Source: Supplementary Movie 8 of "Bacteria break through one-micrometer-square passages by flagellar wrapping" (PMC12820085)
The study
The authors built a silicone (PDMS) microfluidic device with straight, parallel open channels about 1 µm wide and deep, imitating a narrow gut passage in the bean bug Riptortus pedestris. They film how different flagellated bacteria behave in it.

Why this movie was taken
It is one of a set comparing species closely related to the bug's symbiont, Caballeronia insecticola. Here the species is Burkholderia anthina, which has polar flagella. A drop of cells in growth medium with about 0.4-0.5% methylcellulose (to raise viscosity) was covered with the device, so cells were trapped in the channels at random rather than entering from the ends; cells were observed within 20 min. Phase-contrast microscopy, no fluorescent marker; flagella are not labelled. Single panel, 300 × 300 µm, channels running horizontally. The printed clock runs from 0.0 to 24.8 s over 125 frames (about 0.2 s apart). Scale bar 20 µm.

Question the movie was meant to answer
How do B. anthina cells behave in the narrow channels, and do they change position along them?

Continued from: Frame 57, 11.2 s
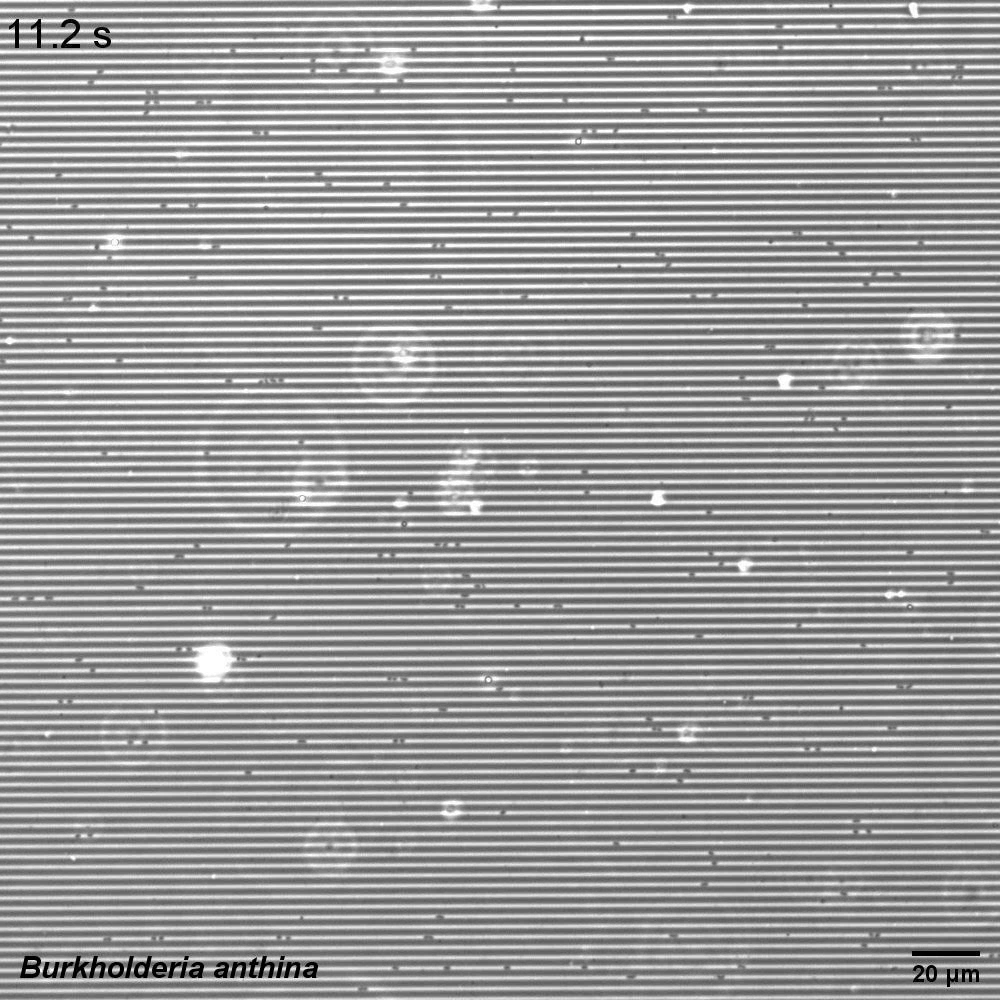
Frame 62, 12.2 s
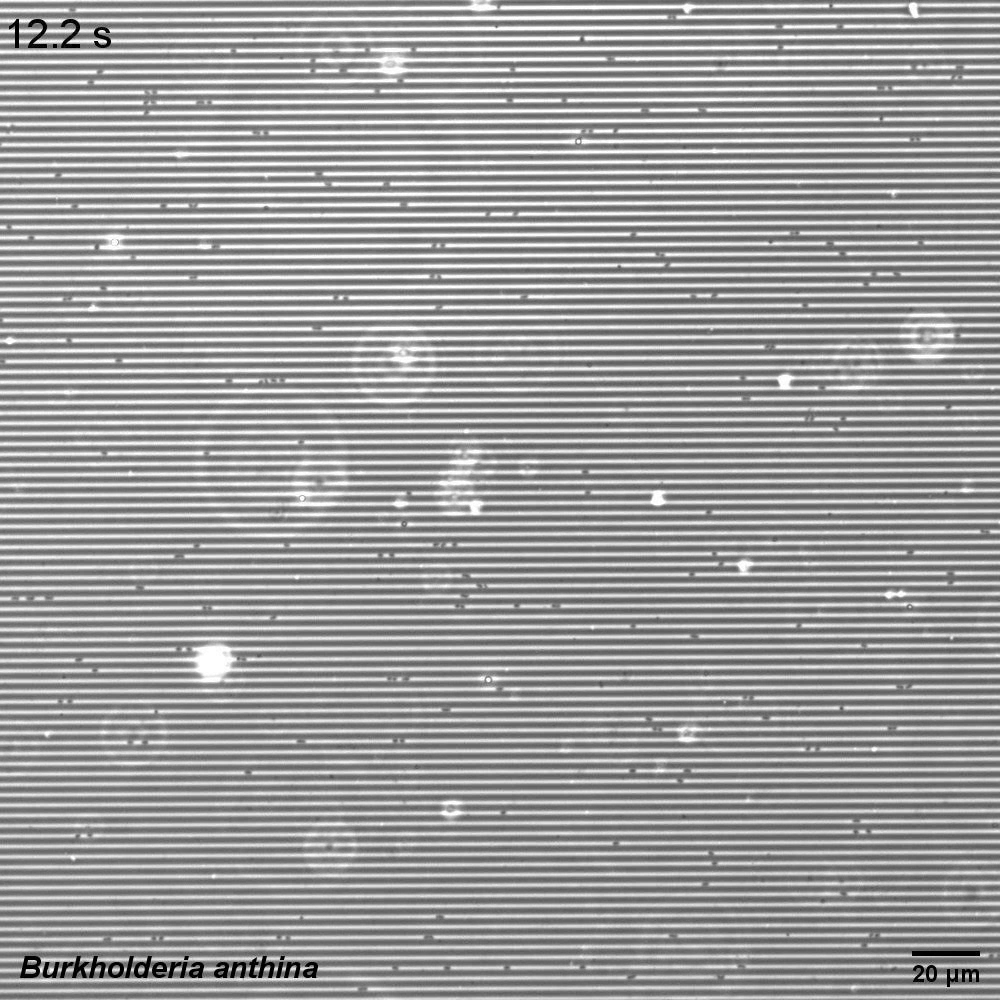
One *B. anthina* cell that had not moved since the start makes a sudden fast run, so an apparently inert cell can hold a working flagellar motor. Beside the bright spot in the upper left, it travels about 7 µm, two to three body lengths, in one second. Nearly all of that is covered within about 0.6 s, at roughly 10 µm/s, then it nearly stops, while rods in the nearby channels stay put. This matches the fastest runs so far. A burst that ends this abruptly would fit a motor pause, or a filament or body catching on the wall.

Another rod, above and left of centre, slides about 3 µm the opposite way, more gradually, which again points to each cell's own propulsion. The rod left of the large bright particle has slowed to a shift within the range of jiggling. Most other cells still make no net progress, so fast travel remains rare and brief.

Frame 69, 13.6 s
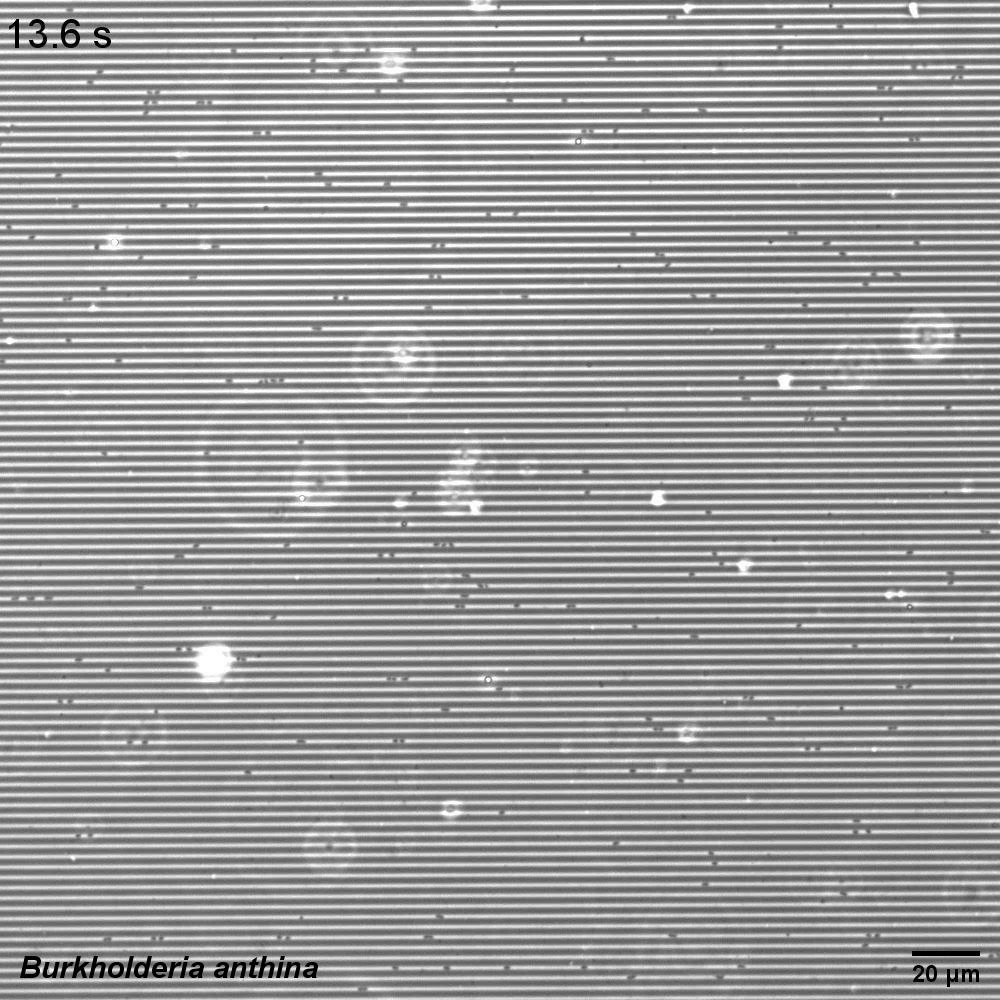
Some active *B. anthina* rods reverse while others drive on, and most cells stay in place. In the lower right, a rod that had rested for over 2 s sprints about 7 µm in 0.6 s, some 12 µm/s, then backs up more than 4 µm, so its net shift of nearly 3 µm hides most of its travel. Just below and right of centre, another rod slides about 4.5 µm away from a still channel-mate that it had approached some seconds ago. It advances gradually at roughly 3 µm/s, so its motor probably turns continuously against drag, now in the other sense. The fixed channel-mate, 11–12 µm behind it at the start, argues against flow along that passage.

The rod left of the large bright particle, almost stalled at the last note, moves another 3.5 µm toward the particle with its net heading unchanged and its neighbour fixed. This would fit a variable load or brief motor pauses better than permanent wedging. Above and left of centre, a rod continues about 3 µm the opposite way, after one brief step back. The sprinter from the upper left adds only about 2 µm and stops, so its burst has not been sustained.

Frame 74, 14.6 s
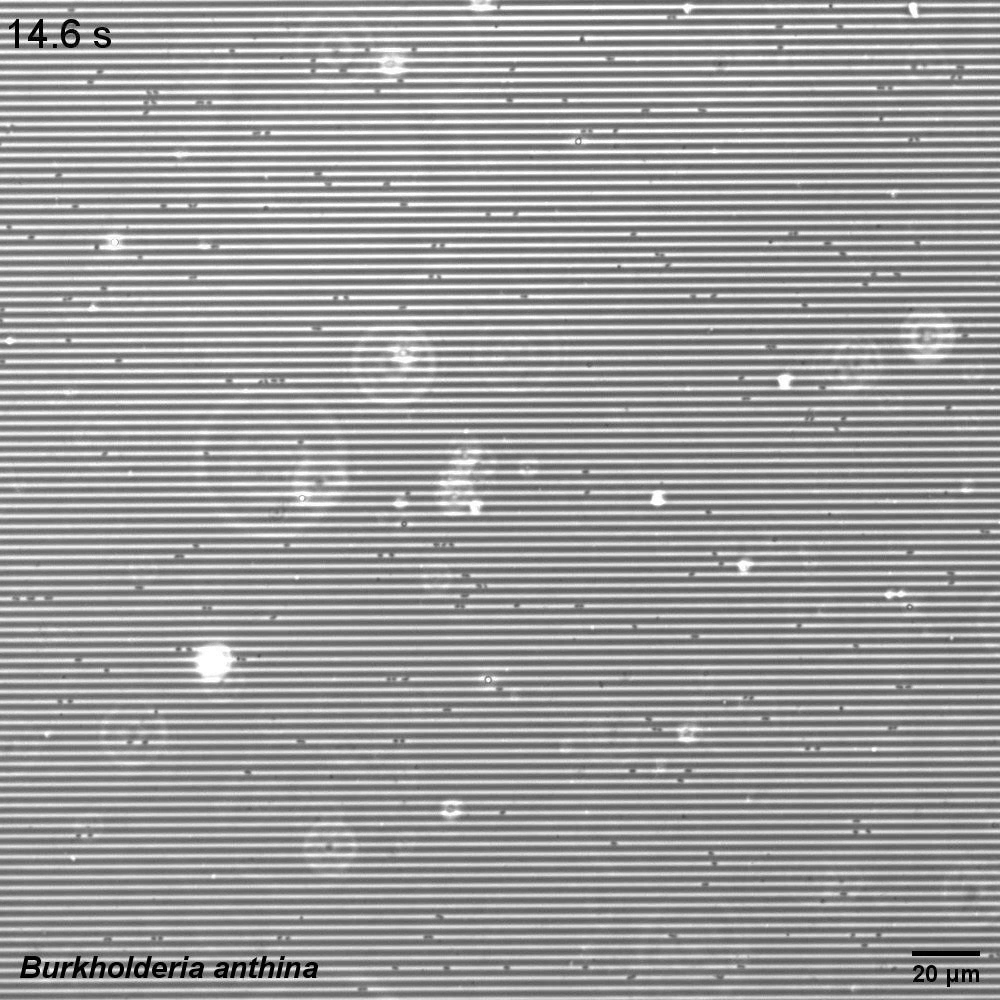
Two *B. anthina* cells run fast in separate channels while nearly all the others stay in place. The rod above and left of centre, which had been covering about 3 µm per interval, now travels roughly 7 µm in one second, while a resting pair a few channels away does not move. Its heading is unchanged, so this is probably the same mode of flagellar rotation working against less drag, or a motor turning faster, rather than a reversal. A cell can therefore shift from creep to a fast run. Near the lower right corner, the rod that had run out and back earlier leaves the same channel-mate again, retreating nearly 5 µm from it before stopping, so that contact does not hold it.

The rod just below and right of centre keeps going the opposite way, but slows to about 2.4 µm/s, and its channel-mate remains still. A rod by the ringed particle at far right moves a similar distance in that direction, and one at lower right only about 1.5 µm the other way. Left of the large bright particle, no rod clearly advances, so the cell active there has stalled again.

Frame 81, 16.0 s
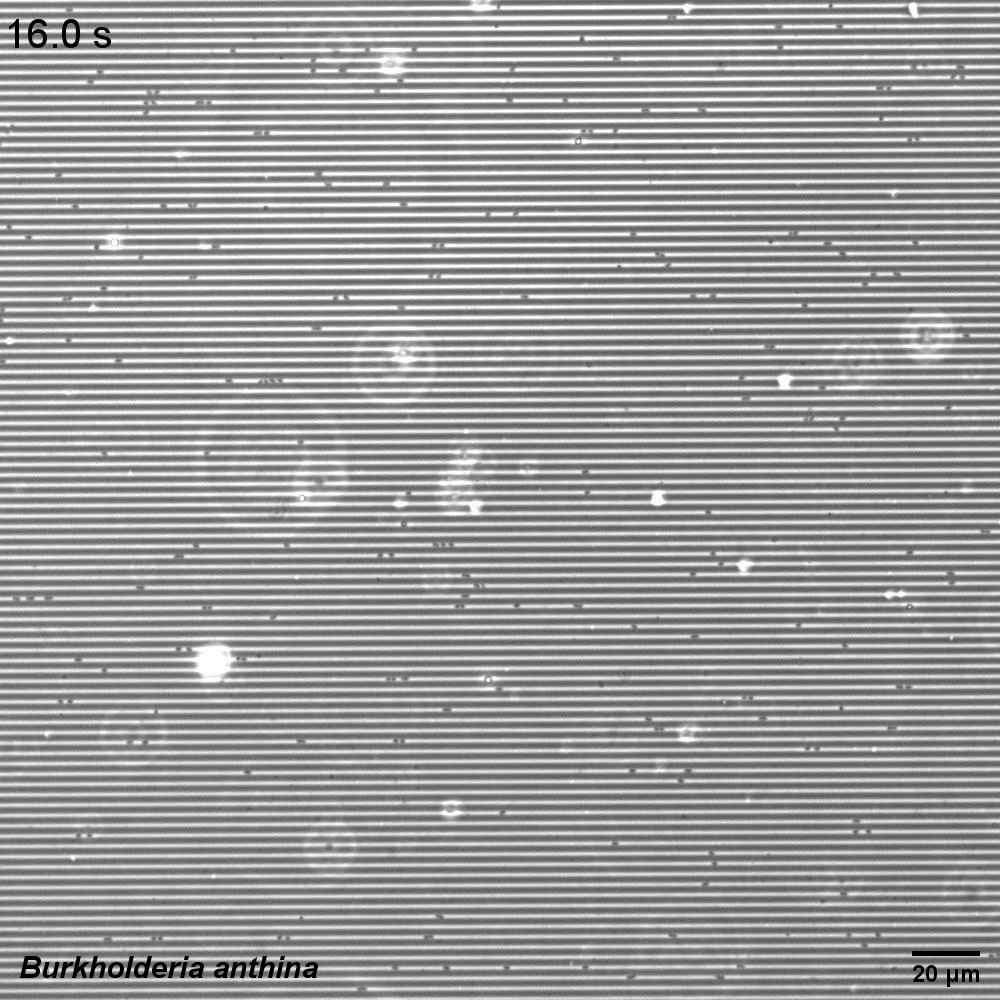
Thrust has faded across the array: *B. anthina* makes almost no progress over these 1.4 s, and no cell that I can follow sustains a fast run. The clearest exception is a lower-right rod that slides about 3 µm along its channel, a little over 2 µm/s, while neighbours in nearby channels stay put. Several other rods shift only about 1 µm, too little to tell weak propulsion from jiggling.

Above and left of centre, where a rod covered about 7 µm in the previous second, no cell now advances appreciably, so that sprint was not sustained. I also see no continued run just below and right of centre. Several recently active cells falling quiet together could be chance, given how few move at all. For each, a motor pause, reduced rotation or a filament caught against the wall would look the same. The cell left of the large bright particle shows no clear reversal: its roughly 1 µm backward shift is ambiguous.

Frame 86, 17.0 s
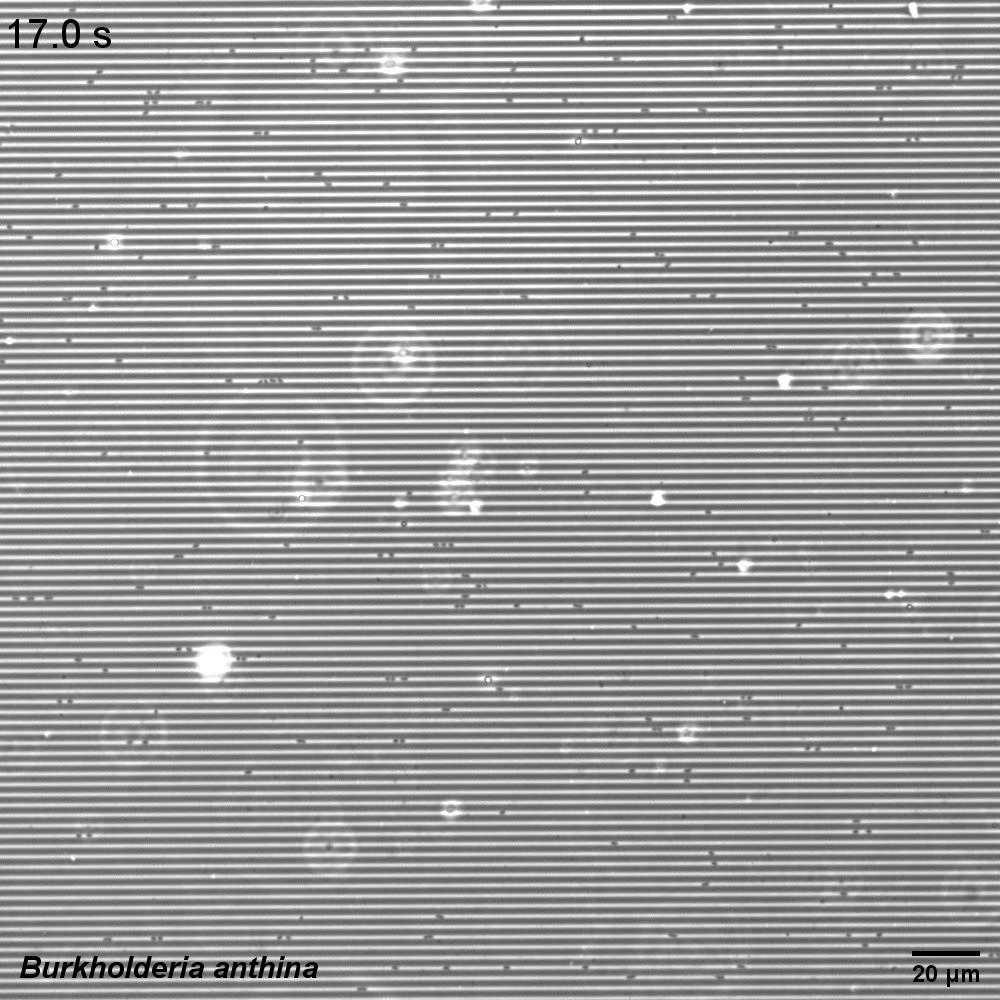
The lull was not a shared shutdown: at least one *B. anthina* cell is again generating strong thrust while nearly all the others hold position. In the lower right, a rod travels about 4.5 µm in one second, roughly two body lengths, while a cell some 30 µm ahead in the same channel stays put. That is twice the speed of the best mover in the previous interval.

Several channels below it, another rod slips about 2 µm the opposite way beside a stationary neighbour. The rod above the ringed particle left of centre moves about 3 µm in that second direction. It is alone in this stretch of its channel and is the earlier sprinter, now heading back the way it came. After its fast run it had rested for about 2 s, so a pause and then a reversal of the motor would explain the sequence, although the flagella are unseen.

Thrust rising in one cell while neighbours stay quiet suggests that its own motor state or wall contact sets the pace, not a change in the shared medium. Fast travel remains confined to very few cells.

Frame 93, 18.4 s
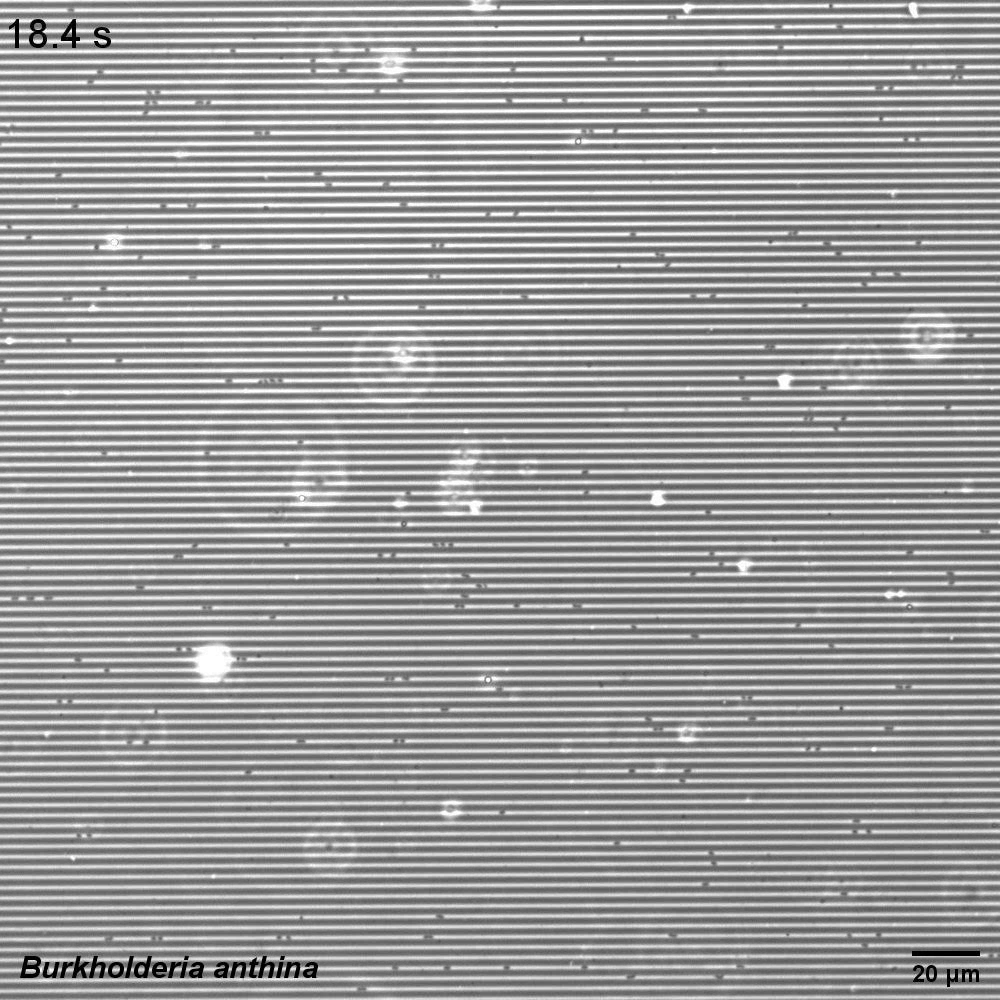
Another *B. anthina* cell reverses: the lower-right rod that had just run fast goes on for about 2.5 µm, then backs up roughly 4 µm in 0.6 s, about 7 µm/s. Its net shift is small, so endpoint positions alone would make it look like a weak creeper. Quick retreat at this speed would suit a polar motor switching its sense of rotation, with thrust as strong backward as forward.

The rest of the active minority creeps. The rod above the ringed particle left of centre slides a further 3 µm or so on its return path, then hovers. In another lower-right channel, a rod steps more than 3 µm the opposite way, so shared flow remains a poor explanation. Near the top, right of centre, a rod slips back about 2 µm, undoing a similar advance.

The cell left of the large bright particle moves less than 1 µm, within jiggling. Most cells keep their positions, so whatever lets a few rods run and reverse is still missing, or still hindered, in the majority.

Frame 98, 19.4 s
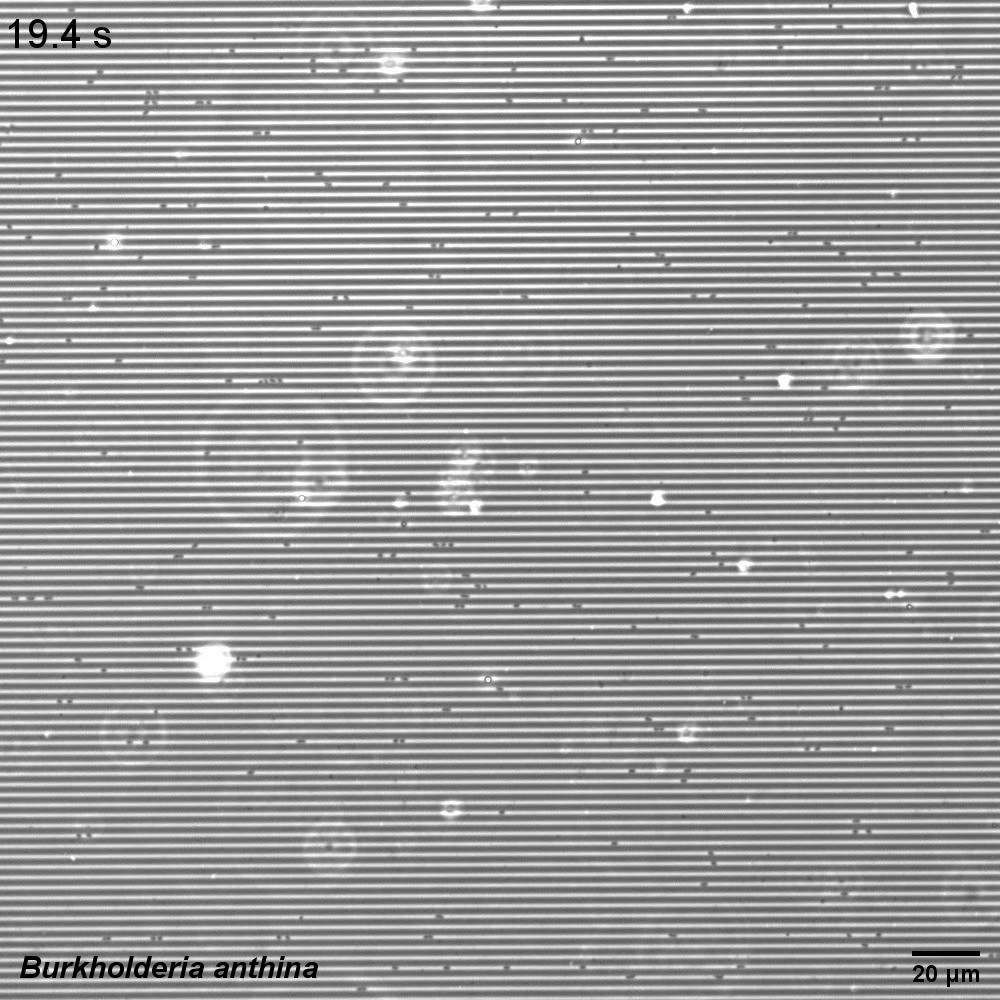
One *B. anthina* cell carries most of the progress in this second, and it has changed direction. The rod above the ringed particle left of centre drifts about 2 µm farther on its return path in the first instant, then backs up 5–6 µm in 0.8 s, some 7 µm/s, ending nearly 4 µm behind where it stood. It had reversed once already a few seconds ago, so this cell now switches every few seconds. A pair of resting cells a few channels away does not shift. Alternating pushing and pulling by one polar bundle would explain this, though neither can be seen.

Elsewhere, rods shift only about 1–1.5 µm, including two at lower right that go opposite ways in separate channels, so weak propulsion is hard to tell from jiggling. The cell left of the large bright particle moves about 1 µm away from it, opposite to its earlier runs. A slow reversal is possible, but a shift this small could still be passive.

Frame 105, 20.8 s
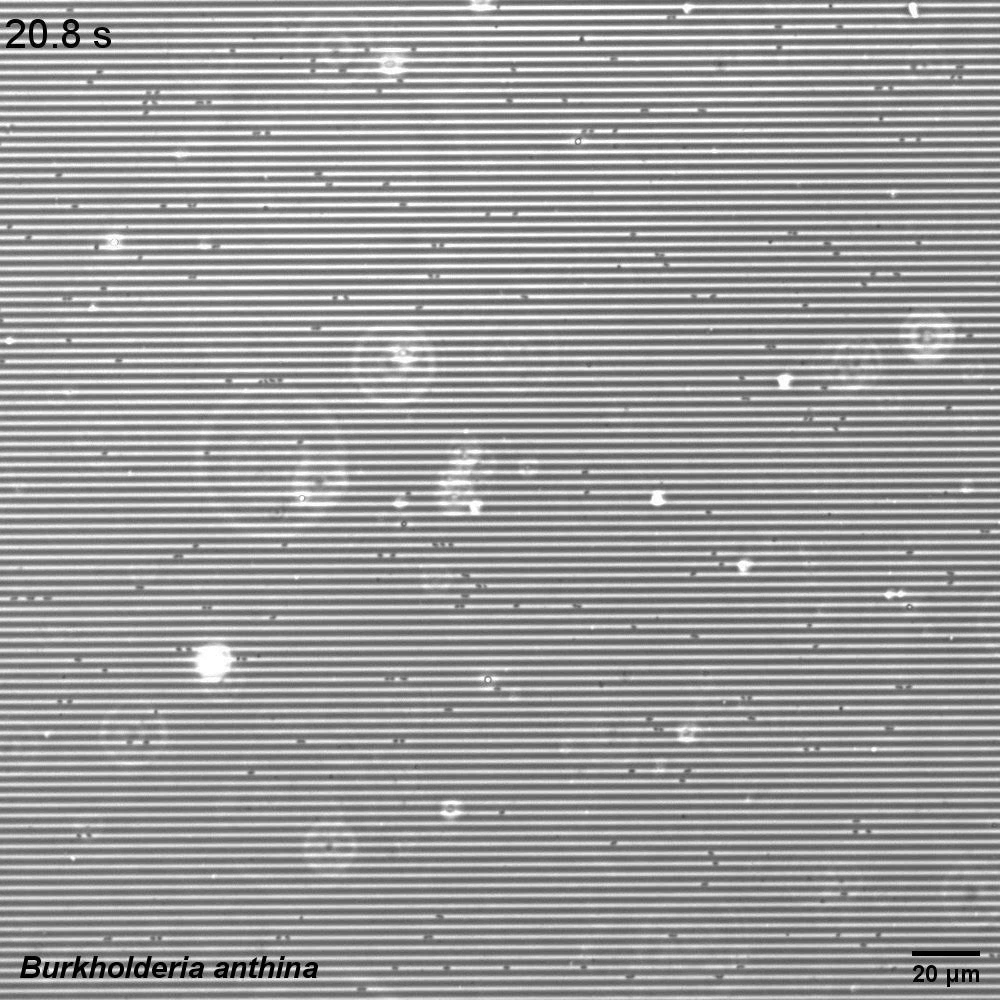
Two *B. anthina* rods whose last shifts were too small to interpret now look self-propelled. In nearby lower-right channels, one gains about 3 µm with its heading unchanged and then stops. The other runs out about 4 µm in 0.6 s, slips back 2 µm and pauses, having been still for about 10 s until the end of the last interval. Directed displacement that adds up over two intervals is hard to get from jiggling, and the opposed paths again argue against a shared current.

The rod above the ringed particle left of centre turns once more and resumes its return, covering about 3 µm at roughly 2 µm/s before it hesitates. Near the lower right corner, the rod that keeps leaving its channel-mate moves a further 3 µm from it. For both, a motor that switches its sense of rotation, with pauses between, would explain the pattern better than one turning steadily.

The cell left of the large bright particle hardly moves, so its possible reversal was more likely passive. Most other rods stay in place, and some may likewise be driving too weakly, or be paused too long, for a single interval to reveal.

